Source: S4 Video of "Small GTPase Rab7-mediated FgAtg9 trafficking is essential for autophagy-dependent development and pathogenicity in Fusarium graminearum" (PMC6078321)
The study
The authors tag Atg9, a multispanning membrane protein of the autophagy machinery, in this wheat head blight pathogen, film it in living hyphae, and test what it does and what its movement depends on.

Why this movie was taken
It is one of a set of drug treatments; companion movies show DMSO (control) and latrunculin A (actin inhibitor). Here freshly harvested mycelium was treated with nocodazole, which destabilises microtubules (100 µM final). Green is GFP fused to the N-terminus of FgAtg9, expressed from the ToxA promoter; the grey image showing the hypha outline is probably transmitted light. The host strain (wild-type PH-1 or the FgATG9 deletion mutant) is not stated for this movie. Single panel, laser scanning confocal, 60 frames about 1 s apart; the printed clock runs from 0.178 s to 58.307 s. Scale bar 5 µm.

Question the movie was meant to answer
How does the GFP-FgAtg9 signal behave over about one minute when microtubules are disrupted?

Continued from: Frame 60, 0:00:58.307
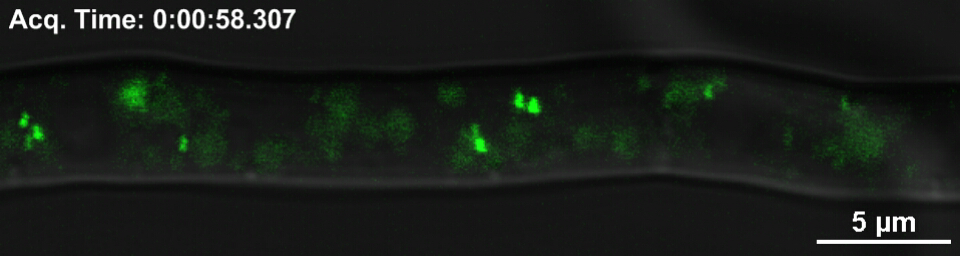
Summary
FgAtg9 is a membrane protein. In yeast and mammals, Atg9 vesicles help seed the autophagosome, so the protein must move between its reservoirs and assembly sites. Here GFP-FgAtg9 marks small puncta, probably vesicle groups, and fainter patches, mostly 1–2 µm and one near 3 µm wide, that are probably vacuoles, though at least one may hide an out-of-focus cluster. Throughout nocodazole treatment the puncta stayed discrete and mobile, but mostly within 1–2 µm. A central cluster gathered by 4 s, loosened by 6 s and kept exchanging neighbours until about 16 s. Two bodies then stayed paired, pivoting at 21–24 s, stretching at 30 s and drawing together at 32 s. From 55 to 57 s they stood about 1 µm apart, and they closed again at 58 s; their unequal brightness suggests they were the same two carriers throughout. One carrier persisted at the large vacuolar patch until about 51 s, with brief losses of focus, then disappeared. Near the lower cortex, carriers made at most short, ambiguous steps, around 29, 36–38 and 48–49 s.

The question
Largely answered for this hypha. With nocodazole present, GFP-FgAtg9 remains punctate and keeps moving for the whole minute. Neighbours move differently, which argues against bulk flow. Motion is mostly short and reversible, as in the central group at 0.2, 14.0, 29.8 and 58.3 s, and no sustained run is traceable. The possible 1.3 µm step at 28.8–29.8 s could be refocusing, and one-second sampling in one plane could miss fast runs. Measured the same way, the one-second steps of bright puncta have a median of about 0.13 µm here, against about 0.23 µm in the DMSO movie and 0.09 µm in the latrunculin A movie. Steps above half a micrometre make up about 5% of links here, 11–18% with DMSO and almost none with latrunculin A. Motion in this hypha is therefore intermediate: less than in the DMSO hypha, but more than in the latrunculin A hypha, where the puncta are nearly static. That is consistent with a substantial actin contribution and perhaps a smaller microtubule one. With one hypha per treatment and unequal image brightness, it cannot establish either, and microtubule loss is not shown here.

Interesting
1. The central bodies pivoted, stretched and returned to about half a micrometre apart, suggesting a flexible tether or membrane bridge. From 22 to 52 s their second-by-second steps along the hypha were strongly correlated (about 0.8), unlike those of other puncta; afterwards they moved more independently. Confidence is moderate to 52 s and low afterwards. Fast super-resolution imaging or correlative electron microscopy could reveal a bridge; two-colour photoconversion could test whether the bodies exchange FgAtg9.

2. Carriers lingered at probable vacuoles, notably the large patch until about 51 s, and a group over the central patch reappeared near the same spot at 53–58 s. This could reflect vacuole contact or autophagosome assembly sites. Confidence in retention is moderate, in assembly low. A vacuolar-membrane dye with tagged FgAtg8 or FgAtg2, in fed and starved hyphae, would separate these.

3. The body near the left upper cortex sharpened into a bar about 1.6 µm long by 47 s, varied in length for several seconds and softened to a dim oval by 55 s. It may be a dense carrier cluster or flattened membrane turning through focus, a reservoir perhaps enlarged by ToxA-driven expression. Confidence is low. Fast volumetric imaging with Golgi and endosome markers and native-promoter expression would test this.

